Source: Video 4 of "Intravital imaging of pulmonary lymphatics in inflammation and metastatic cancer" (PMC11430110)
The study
The authors hold a small region of lung still under a suction window in living, anaesthetised, mechanically ventilated mice, and film the collecting lymphatics that run alongside pulmonary veins, to study lymph flow and immune cell traffic.

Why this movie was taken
It tests a drug intervention during acute lung inflammation. Rosa26 mTmG mice, in which all cell membranes are fluorescent (red), received bacterial LPS into the lungs plus either vehicle control or pertussis toxin (1 µg, intravenous), which inhibits signalling through Gαi-coupled receptors, including chemokine receptors. No separate lymphatic or leukocyte marker is used; collecting lymphatics are recognised by their two-leaflet valves and their position in the cuff around the vein. One field is shown at a time: the movie opens on "LPS + vehicle control" and ends on "LPS + pertussis toxin". A clock is printed at lower right; it may restart between clips. Scale bar 50 µm, drawn separately in each clip. The interval between LPS and imaging is not stated for this movie.

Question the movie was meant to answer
Does pertussis toxin affect leukocyte flow within pulmonary lymphatics after LPS, and if so how?

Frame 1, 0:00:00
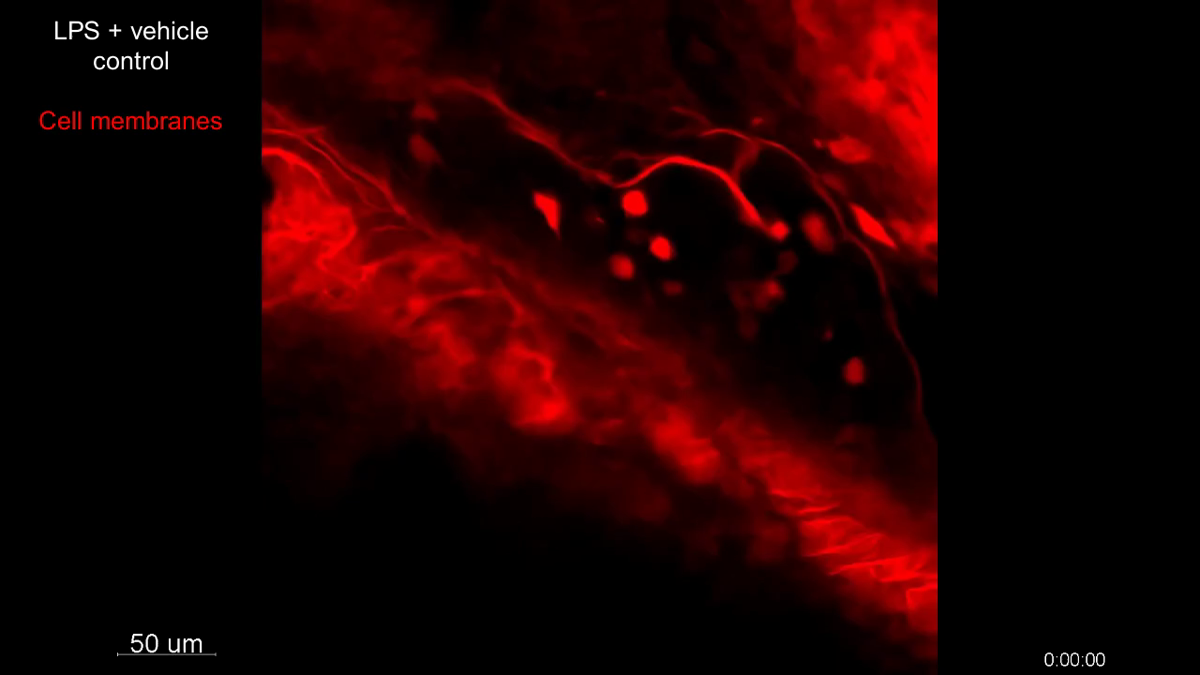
This is a collecting lymphatic in the cuff around a pulmonary vein, and it is carrying leukocytes out of an LPS-inflamed lung. Its lumen is dark because lymph has no membranes to label, and a thin endothelial wall bounds it. A curved fold projecting from that wall, with a pocket behind it, is probably one leaflet of a valve; the opposing leaflet is not clear. The denser, cross-banded tissue alongside is probably vein wall, which in mice contains cardiac muscle.

In other work, collecting lymphatics drain fluid and immune cells toward lymph nodes, and valves prevent backflow. In the lung, breathing is thought to supply much of the propulsion. Leukocytes reach lymph by crossing lymphatic endothelium, often guided by chemokine receptors such as CCR7 that signal through Gαi. Pertussis toxin blocks that signal, so it could reduce cell entry or alter cell behaviour inside the vessel without stopping lymph flow itself.

In this vehicle control, about ten mostly rounded cells, roughly 10–13 µm across, occupy the lumen, several near the leaflet. Their size and location suggest leukocytes, but the membrane label cannot identify the type. The inflamed lung is therefore loading cells into lymph, though one frame cannot show whether they are flowing, paused or adherent.

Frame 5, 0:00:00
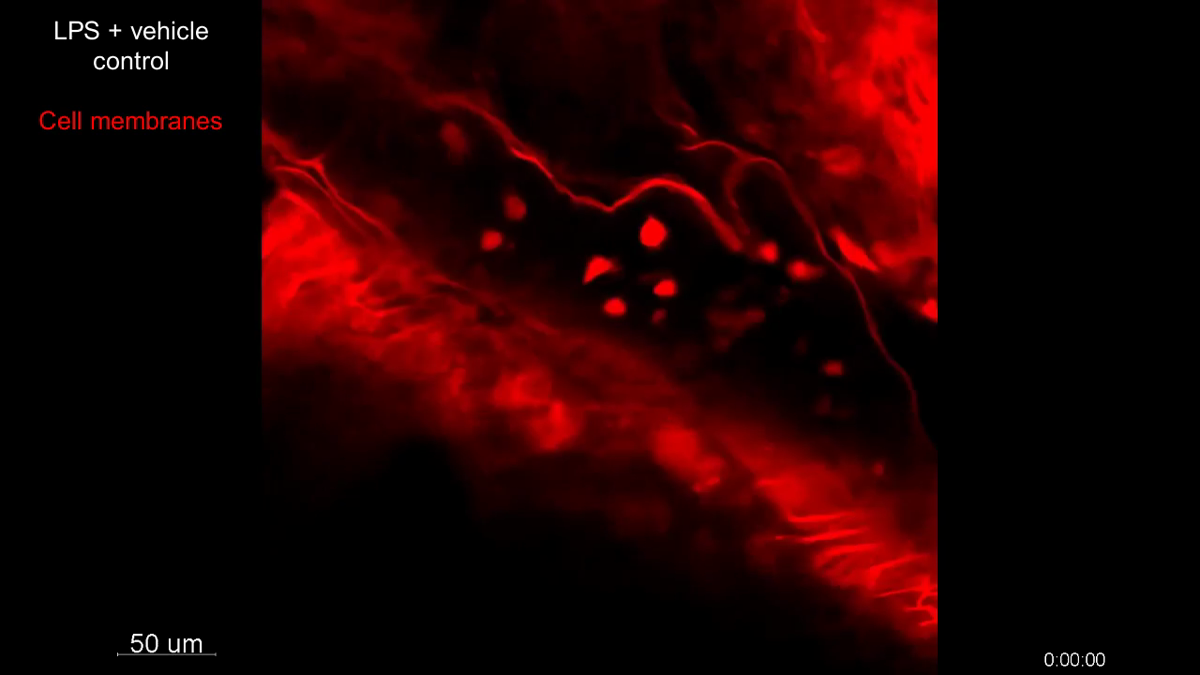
Lymph appears to be carrying suspended leukocytes toward the valve, on top of a movement of the whole tissue. The wall, leaflet and vein shift and deform together, and different vein texture comes into focus, so ventilation or heartbeat is probably moving the tissue through the imaging plane. Most cells near the leaflet largely keep their arrangement and move with it. If the wedge-shaped cell is the same one, though, it has advanced roughly 30 µm relative to the wall and turned, joining that cluster, and two cells now occupy the lumen behind it.

The clock has not yet advanced a second. Crawling leukocytes cover only micrometres per minute, so chemokine-guided migration cannot explain this; passive tumbling in lymph can. The leaflet's free edge points the way these cells moved, consistent with forward flow, but cells could also have entered from another depth, and two frames cannot establish net transport.

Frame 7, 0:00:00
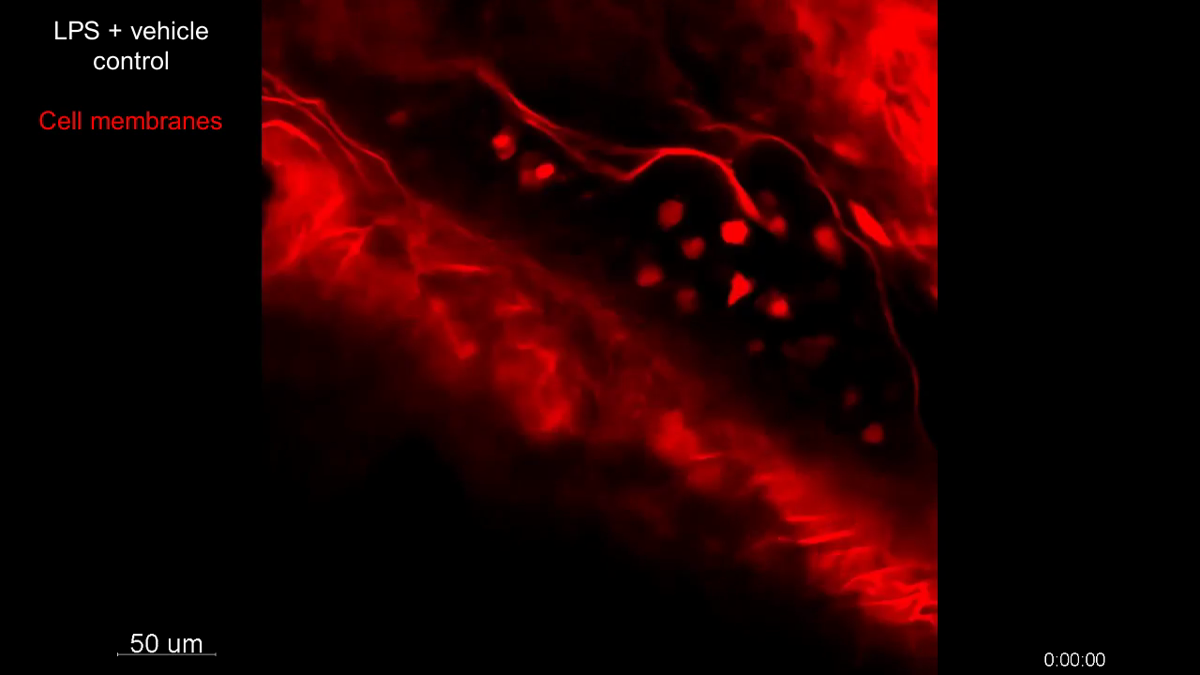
Lymph is now carrying leukocytes forward past the valve leaflet, which strengthens the case for real transport. The wall, leaflet and vein shift together again, probably with ventilation or heartbeat, but the luminal cells outrun them. If the wedge-shaped cell and the large bright cell are correctly matched, they advance roughly 65 and 35 µm relative to the leaflet. The wedge-shaped cell, lying farther from the leaflet, catches up with the bright one, as expected if lymph moves faster away from a surface. Several cells follow them, so the inflamed lung is still supplying cells from upstream.

Two cells near the leaflet's free edge, by the mouth of the pocket behind it, mostly shift with the tissue. They probably sit in slower lymph there, though adhesion is possible. The leaflet leaves a wide channel and does not close, consistent with forward flow. Cells moving through the focal plane keep speeds and matches uncertain.

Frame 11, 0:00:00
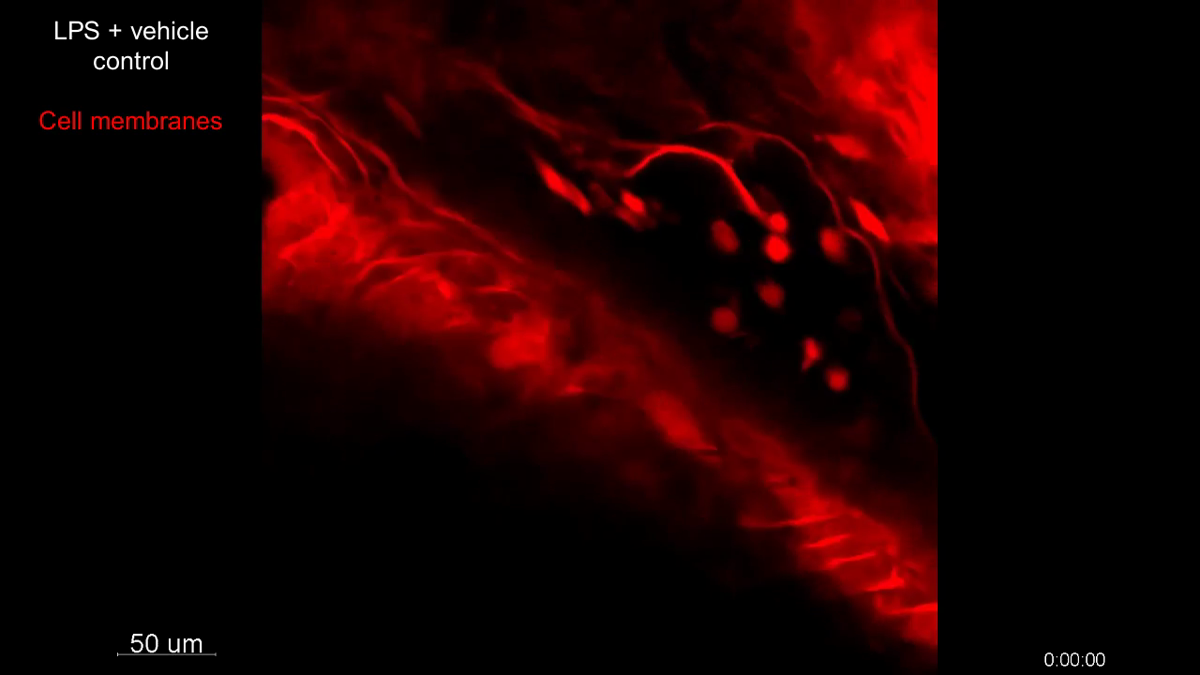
Lymph keeps sweeping leukocytes forward through the open valve, and the evidence is now cleaner because the leaflet and adjacent lymphatic wall barely move. Vein texture still changes, so the tissue is not wholly still. Matched by their arrangement, the wedge-shaped cell and its neighbours in mid-channel advance about 45–50 µm as a loose group, while the large bright cell near the leaflet covers only about 23 µm. Such a gradient is expected of cells carried in viscous flow that slows near surfaces, and it is too fast for crawling.

One cell at the leaflet's free edge and another by the pocket hardly move. Recirculating or near-stagnant lymph could hold them, and so could adhesion.

Two cells arriving from upstream, probably those seen there before, look drawn out along the flow. Scanning while they move probably stretches them, though real deformation is possible. Successive views are only about 0.13 s apart, so mid-channel lymph is moving at roughly 350–400 µm per second at this moment. That is a momentary speed and need not be the net rate of drainage.

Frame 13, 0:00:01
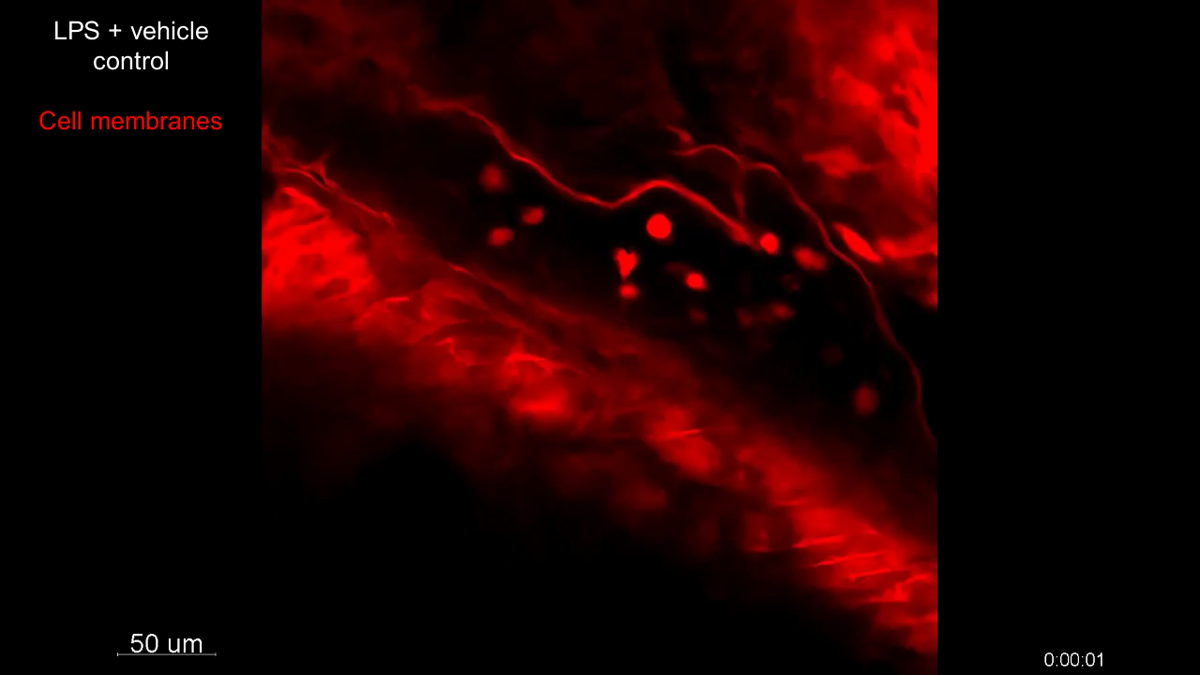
Leukocytes have swung back upstream, so lymph in this vessel oscillates. About half a second into the recording (the whole-second clock rounds up), the notched, wedge-like cell, its rounded companion, the large bright cell beside the leaflet and three cells upstream stand in nearly the arrangement they had a few views earlier. A whole set of look-alike newcomers in the same pattern is unlikely. Relative to the leaflet, the wedge-like cell has returned about 100 µm and the bright cell about 55 µm in roughly 0.13 s, so the reversal, like the forward surge, is fastest in mid-channel. The forward sweep was therefore the outward part of a stroke, and net transport is still unmeasured.

Unlike the drawn-out cells seen before, the upstream ones are round, which suggests slower lymph while they were scanned and favours scan distortion as the earlier explanation.

Wall, leaflet and vein shift together again, probably with ventilation or heartbeat. The leaflet now appears continuous with the lymphatic wall upstream, which supports its identity. It leaves the channel open even though the cells have just moved backward past it. One cell at its free edge and another by the pocket keep their places as the leaflet moves, consistent with adhesion or sheltered lymph, if they are the same cells.

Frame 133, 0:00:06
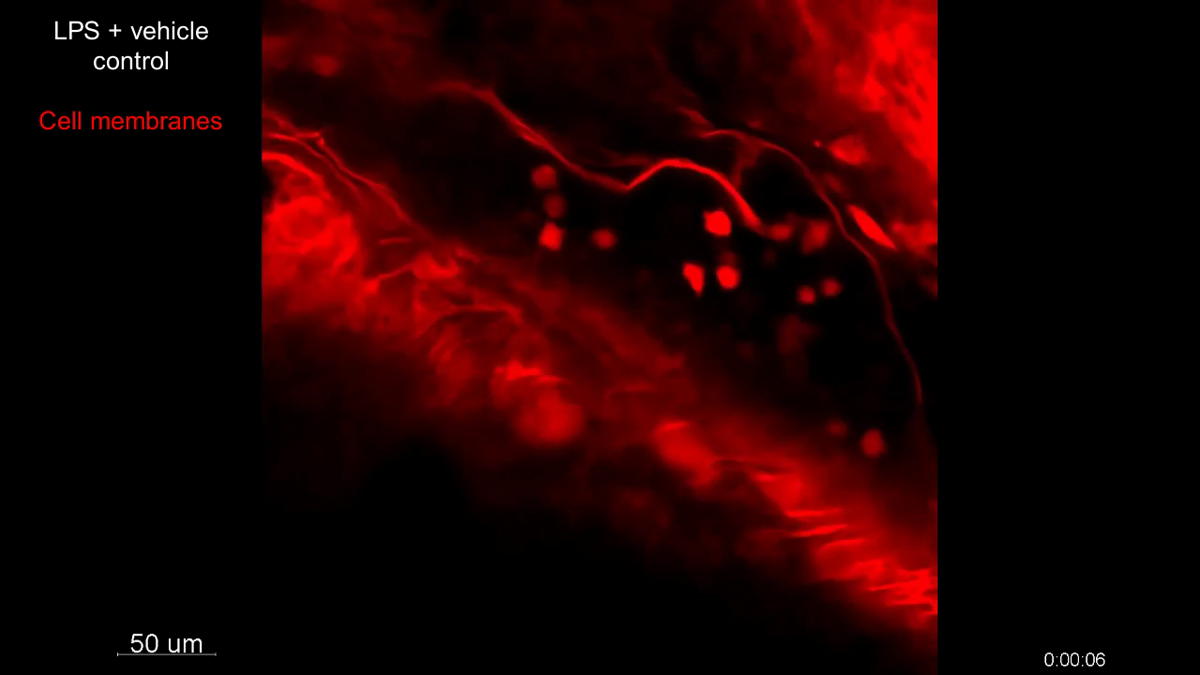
Lymph in this vehicle-treated lung sloshes with a real forward drift underneath. Leukocytes surge past the leaflet, by roughly 100–150 µm in mid-channel and less beside the leaflet, then return most of the way within one cycle of about 0.55 s. The wall and vein rock at the same rate, about 108 cycles per minute, which fits mechanical ventilation, although images arriving about eight times a second could conceal a contribution from the faster heartbeat. Ventilation probably squeezes and releases the vessel.

Compared at the same point of the stroke, the notched cell stands about 90 µm farther downstream than it did five seconds ago, a drift of roughly 17 µm per second. It advances a little in each cycle and closes on the round cell ahead of it, while the bright cell beneath the leaflet gains only about half as much. Each stroke thus leaves cells roughly 10 µm farther along, so most of the motion is returned and the remainder is export.

The visible leaflet keeps its arch and shows no closure during return flow, perhaps because the reversal is brief or its partner lies out of plane. Cells persist at its free edge, consistent with sheltering or adhesion.

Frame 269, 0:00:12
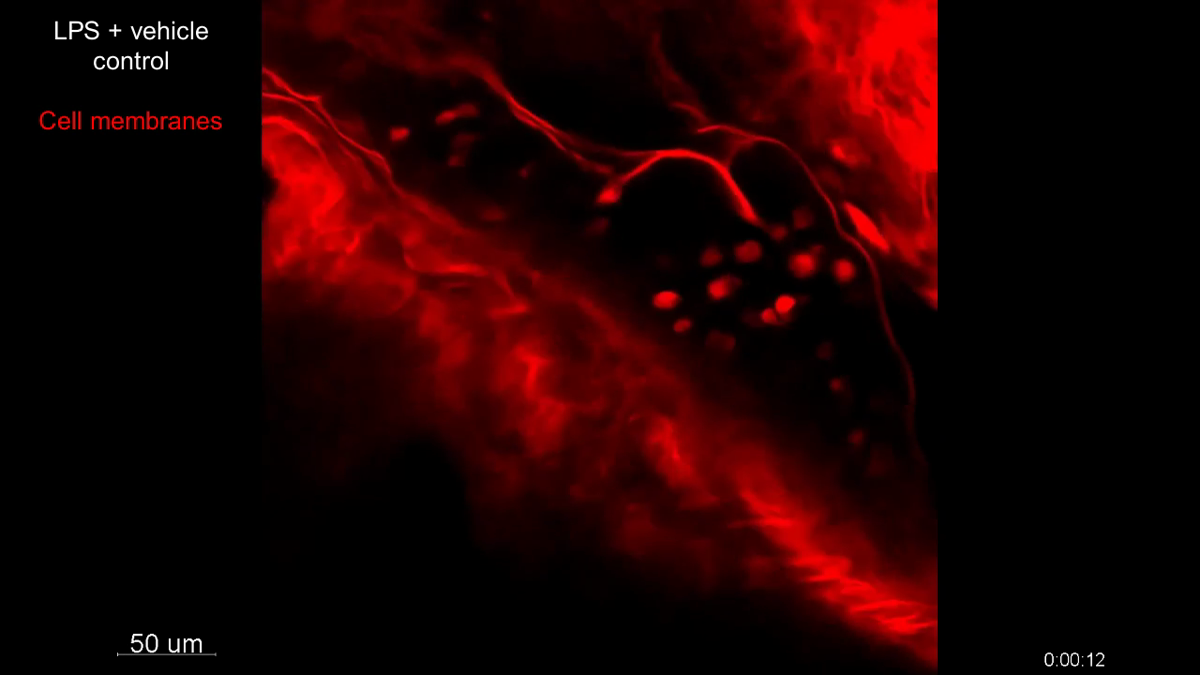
Lymph in the vehicle-treated lung keeps sloshing, and its forward drift carries leukocytes steadily toward and past the valve. The current view falls near the outward end of a stroke, when most leukocytes crowd beyond the leaflet's free edge. Within each cycle they swing back upstream, pause, and surge out again with the rocking vein and wall, still as expected from ventilation. Cells look drawn out mainly as the flow turns and returns, again favouring scan distortion.

Compared at matching points of successive strokes, cells upstream of the leaflet advance about 30–40 µm per second and slow to roughly 10–20 µm per second as they pass beneath and beyond it, where the lumen is wider. The notched cell and its neighbour move on in this way. A bright clump of leukocytes then enters from upstream at about 8.5 s and has travelled roughly 100 µm toward the leaflet by now. The inflamed lung is therefore both clearing cells along this vessel and refilling it, a sustained net export.

A bright cell stays beside the leaflet at matching phases and drifts far less, either sheltered by slow near-surface lymph or weakly adherent. The visible leaflet does not close even during the return.

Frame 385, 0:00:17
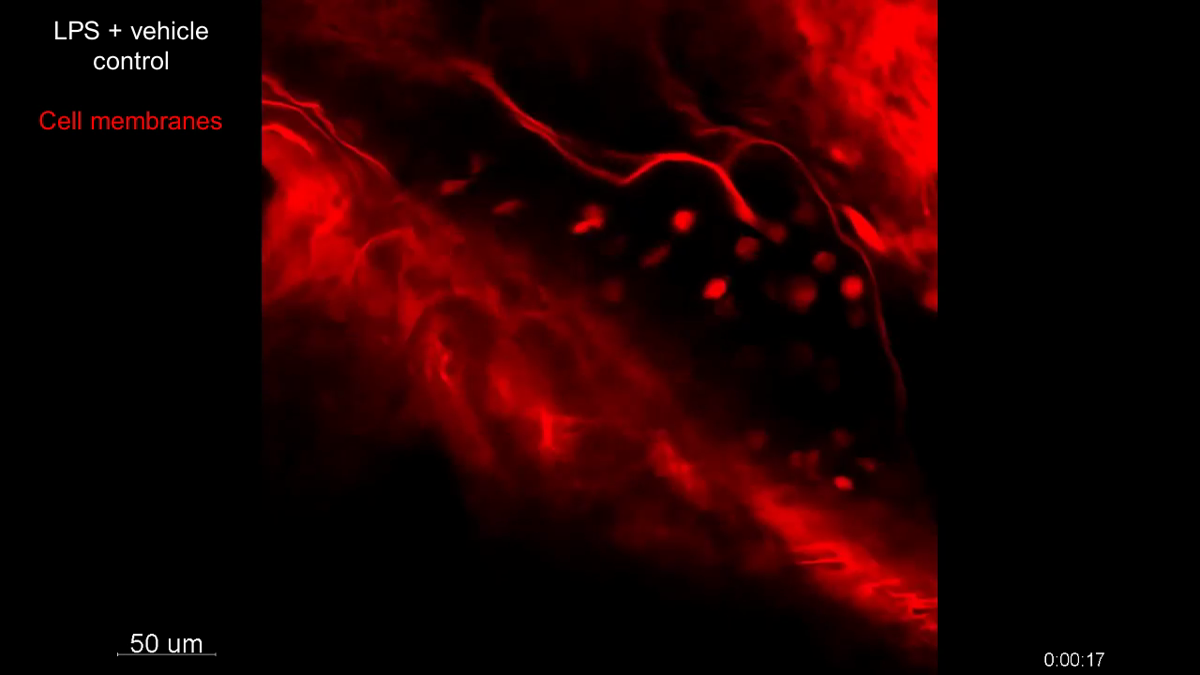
Vehicle-treated lymph goes on draining leukocytes through the open valve beneath the ventilation-like sloshing. This view falls at nearly the same point of the stroke as the one at 12 seconds, so the new distribution of cells, several now upstream of the arch and beneath it, mostly reflects turnover. The clump that had approached the leaflet has moved past it, slowing to about 10–20 µm per second in the wider lumen. A single cell behind it has advanced about 30–35 µm per second, and further cells have entered from upstream.

Flow differs across the lumen. Upstream and mid-channel cells are carried far within each cycle, while one bright cell near the lymphatic wall beyond the valve pocket arrives by about 15 s and then swings much less and hardly drifts. Cells also recur at the free edge and pocket. Slow near-wall lymph probably shelters them, though weak adhesion remains possible.

Vehicle-treated vessels therefore seem to hold both mobile and lingering leukocytes: a stream in transit and a smaller set held near the wall and valve. That is a useful baseline for pertussis toxin.

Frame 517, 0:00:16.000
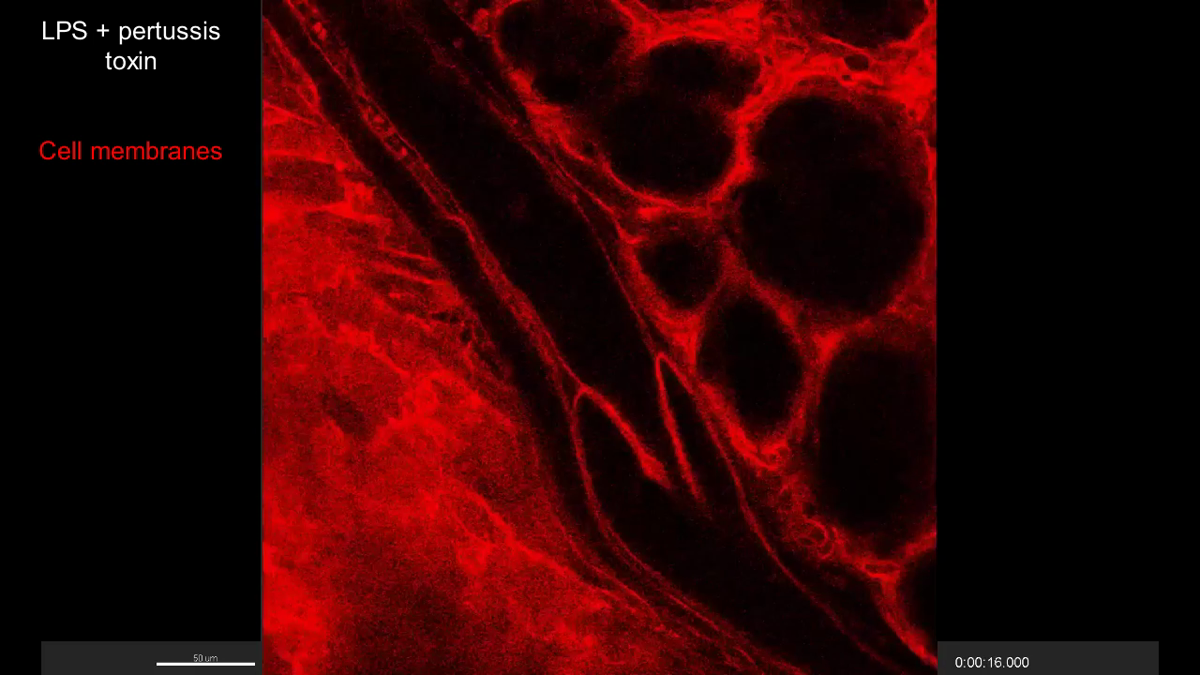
Lymph in this pertussis toxin-treated, LPS-inflamed lung is nearly free of leukocytes, unlike the crowded control. This is a different field with a restarted clock. The collecting lymphatic lies between vein wall and air-filled alveoli, and both leaflets of its valve are clear. No bright rounded cell appears in the lumen. The one candidate is a dim body about 10 µm across, upstream of the valve, which stays in nearly the same place relative to the vessel through these 16 seconds. It is probably attached to the wall above or below the focal plane, because a free cell would be carried by moving lymph. A few smaller bright bodies sit in the tissue along the wall, probably outside the lumen.

Tissue rocking persists, so a mechanical drive for lymph is still present, though one image per second is too slow to read its rhythm. The leaflet tips nearly meet at some moments and stand apart at others, suggesting a mobile valve, though alveoli stretch with the leaflets, so scanning during motion exaggerates this. Without cells as tracers, flow cannot be judged.

The result fits blocked Gαi signalling reducing leukocyte entry into lymphatics. Reduced recruitment from blood into lung, or variation between vessels, could also explain it.

